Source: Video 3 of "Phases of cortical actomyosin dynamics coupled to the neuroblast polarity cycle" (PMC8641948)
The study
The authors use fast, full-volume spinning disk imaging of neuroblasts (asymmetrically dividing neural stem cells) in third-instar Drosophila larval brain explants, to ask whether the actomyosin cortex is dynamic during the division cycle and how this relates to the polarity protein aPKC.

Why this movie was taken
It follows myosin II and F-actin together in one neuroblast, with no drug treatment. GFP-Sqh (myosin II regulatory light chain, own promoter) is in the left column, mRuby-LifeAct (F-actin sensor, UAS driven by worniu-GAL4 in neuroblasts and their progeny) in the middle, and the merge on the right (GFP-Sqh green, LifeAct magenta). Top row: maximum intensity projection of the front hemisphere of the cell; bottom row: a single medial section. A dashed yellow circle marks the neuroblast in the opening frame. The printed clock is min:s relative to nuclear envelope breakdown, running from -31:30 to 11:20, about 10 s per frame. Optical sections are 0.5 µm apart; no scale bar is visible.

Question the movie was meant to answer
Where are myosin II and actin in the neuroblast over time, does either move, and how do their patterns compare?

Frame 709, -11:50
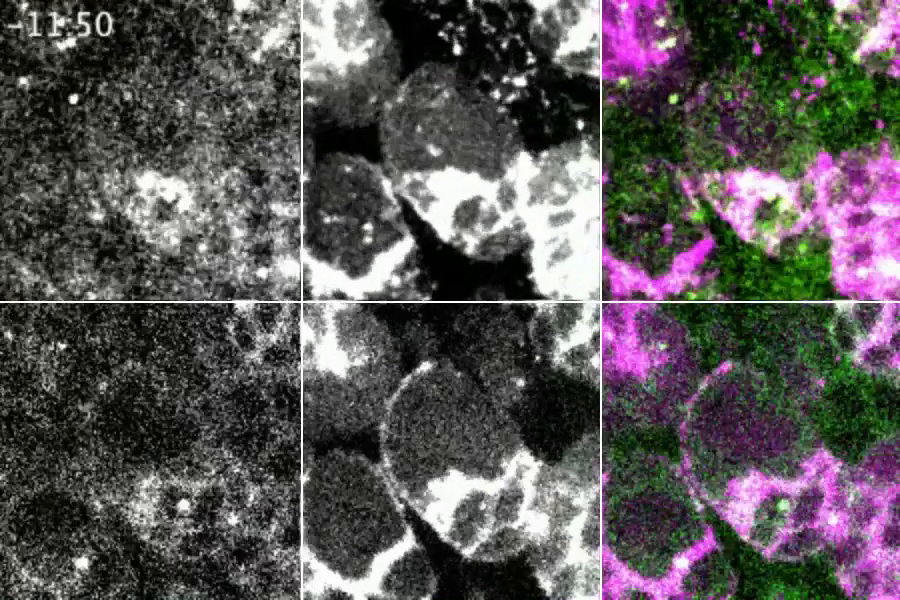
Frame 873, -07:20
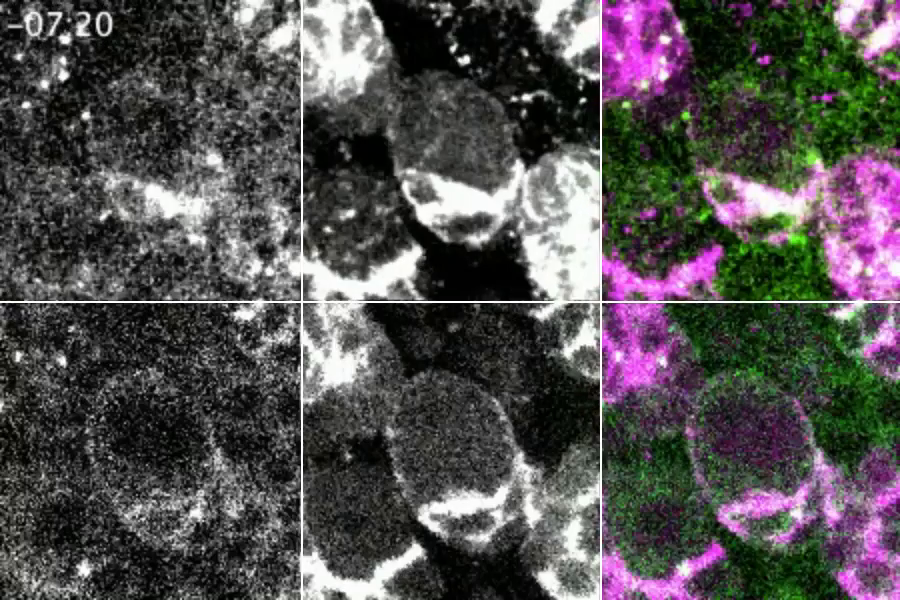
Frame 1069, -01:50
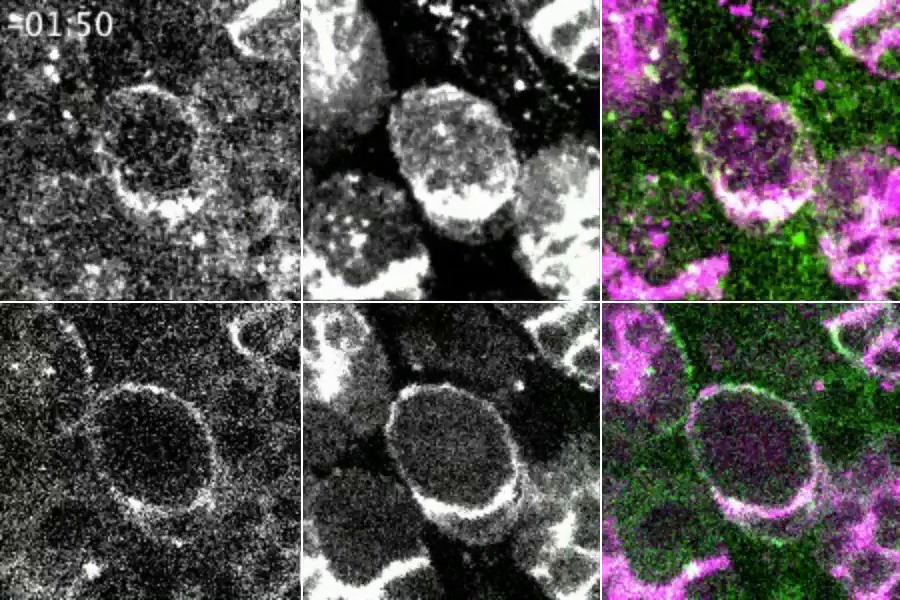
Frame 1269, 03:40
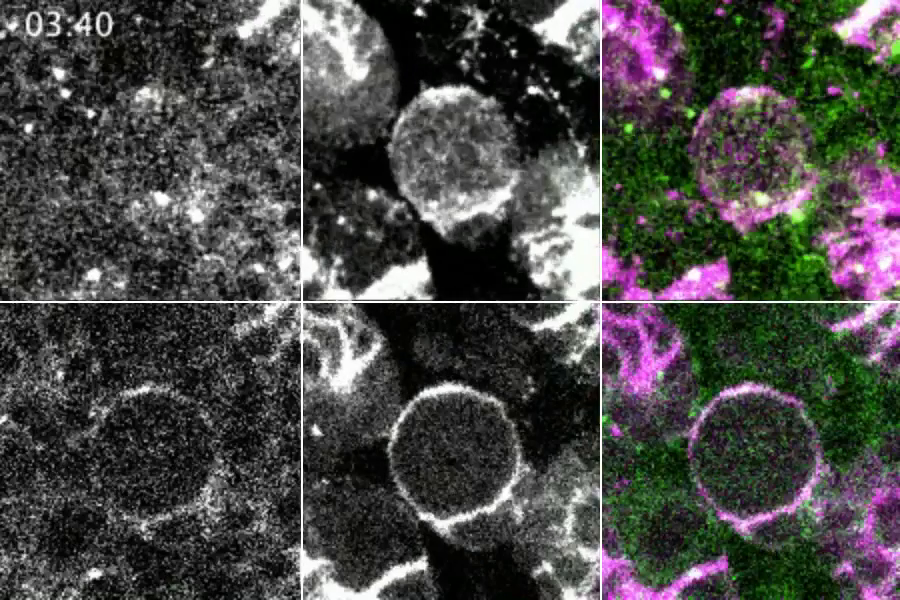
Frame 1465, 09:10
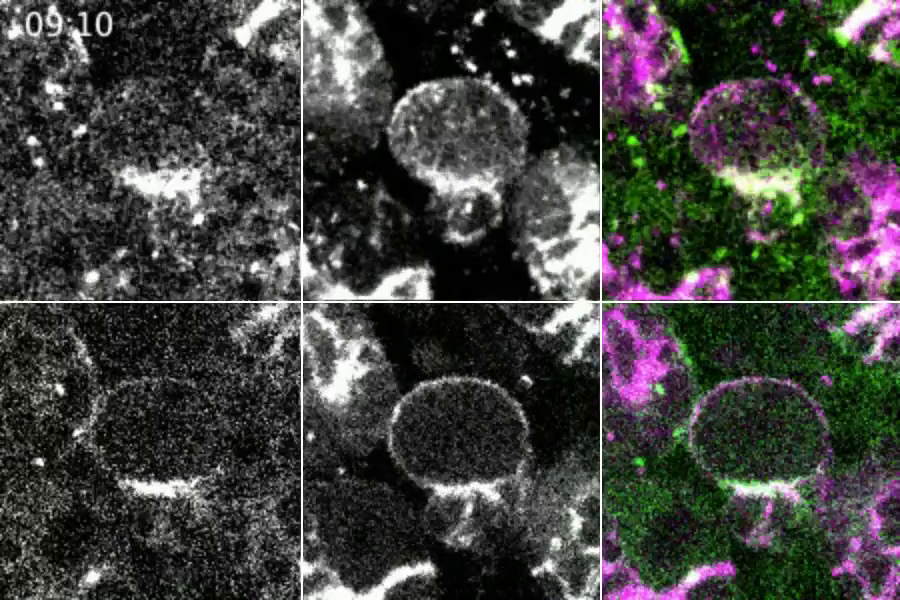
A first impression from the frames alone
The cortex changes from waves that pass over fixed marks to slow apical movement of marks within about two minutes. Seen: a compact LifeAct spot drifts apically from about -03:20 and a mid-surface spot keeps approaching the apical edge until 00:30. Surface waves end after -01:20, and an apical cap of both proteins forms from -01:00. Inference: polarity or mitotic signals may turn a wave-forming cortex into a flowing one, and flow starting before waves end suggests overlap rather than a clean switch. Only a few features support true sliding.

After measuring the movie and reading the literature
Actin waves give way to slow apical flow
In three of three untreated fly neural stem cells followed closely, fast actin waves faded shortly before division as surface actin began creeping toward the cell's top, a change the source paper already describes and plots.

Two tests the claim needs could not be run here: separating sliding from local reassembly, and removing aPKC. The cause of the change is therefore untested.

What is seen: before nuclear envelope breakdown (NEB), actin and myosin pulses sweep across this neuroblast about once a minute. Seven strong LifeAct pulses occur between -8:00 and -1:40, followed only by weak ones. Five of the seven, from -6:50 to -2:40, run right to left at about 25 µm/min; one earlier pulse tilts apically and the last has no clear direction.

Under these waves lies a mid-surface LifeAct mark. Pulses jostle it, but it keeps its apical-basal level until after -3:00, then shifts about 24 px (about 2 µm) apically by NEB, with a pause between -1:50 and -0:10. The apical edge moves the other way as the cell rounds, and uniform shape change predicts basal movement, so the stated refutation is not met for this mark. The second mark, near the apical margin, fails: it had already covered the same range. The myosin cap starts sooner than stated, by about -2:10.

The sequence of waves then apical drift appears in 3 of 3 untreated, fully sampled cells. Clear overlap appears in 1 of 3. In Video 1 it lasts about a minute, within the smoothing window; in Video 2 the phases are nearly sequential. Several measurements are weak or contrary: correlation tracking was unreliable in this movie, Video 2 showed apical values at some early times too, and the cytochalasin D cell still drifted up to 2.2 px/min before NEB although its marks look nearly level. The 13-cell compilation was decoded at one-minute steps and cannot decide.

The best explanation is the paper's own. The text describes static patches under passing waves, then sustained apical movement starting 1.9 ± 1.0 min before NEB. Figure 4C is a kymograph of this movie with the waves, the diagonal mark and the cap; Figure 1E labels the same phases. Earlier work measured aPKC patches moving apically at about 1.2 µm/min, within this mark's range.

What is left is small: in this one cell most late waves run sideways, and two pass while the mark is already moving, whereas the model figure draws bands that reorient. That hints at two superimposed processes, but one cell, one good mark and 10 s sampling cannot establish it. I score it low because the main finding is already published and plotted.

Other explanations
1) Shape change only: for, the cell rounds over these minutes; against, rounding predicts basal movement, the opposite of what is seen; about 0.05. 2) Whole-cell rolling: for, the back hemisphere is not shown; against, material gathers at the retreating apical edge and two other cells drift apically too; about 0.05. 3) Local assembly and disassembly mimicking motion: for, the mark flickers and pauses as waves pass; against, persistent streaks in three kymographs; about 0.15, not separable here. 4) Waves reorient and become the flow (the paper's drawing): for, the -480 s pulse tilts apically and Videos 1 and 2 were not fitted for direction; against, 5 of 7 strong pulses here run sideways, up to -160 s; left open. 5) Duplicates, drift, saturation: duplicates removed; the medial basal edge is steady; saturated basal actin lies outside the tracked region; unlikely.

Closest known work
Nearest: PMC8641948 (opened, the source), same observation and same cell in Fig 4C; left over is only the explicit overlap (1 of 3 cells) and the sideways direction of late pulses (1 cell). PMC6524966 (opened in part): aPKC patches flow apically over 3.9 min at 0.02 µm/s and need actin; no actin waves in the passages read. PMC8174105 (opened in part): membrane domains move apically with aPKC, actin dependent; states that actomyosin dynamics during polarization had not been reported. PMC10331462 (passages only): nothing on a wave-to-flow switch in what was returned. PMC4359025 (abstract only): Ect2/Pbl, Cdc42, aPKC and Par6 reorganise the mitotic-entry cortex in an epithelium; possible mechanism. PMC5680339 (abstract only): later, basally directed anaphase flow.

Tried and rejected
Region-wide correlation of wave-suppressed LifeAct: Video 1 gave 2.2-4.8 px/min apical from -4 to 0 min against -1.7 to +0.8 before, but fell to -0.8 at +1 min; Video 2 gave 2.7-6.8 px/min from -2 to +4 min, but also 6.0 and 3.5 px/min at -12 and -9 min and only 1.0 at -3 min, with low correlation (0.33-0.55); main movie unreliable; CytoD 0.5-2.2 px/min before NEB, 0 for 0 to +2 min, then up to 1.2. The method therefore supports Video 1 best and is not decisive alone. Kymographs of 13 cells were too coarse in time. The apical spot was dropped. The medial contour kymograph was viewed, not quantified. Wave direction was not fitted in Videos 1 and 2.

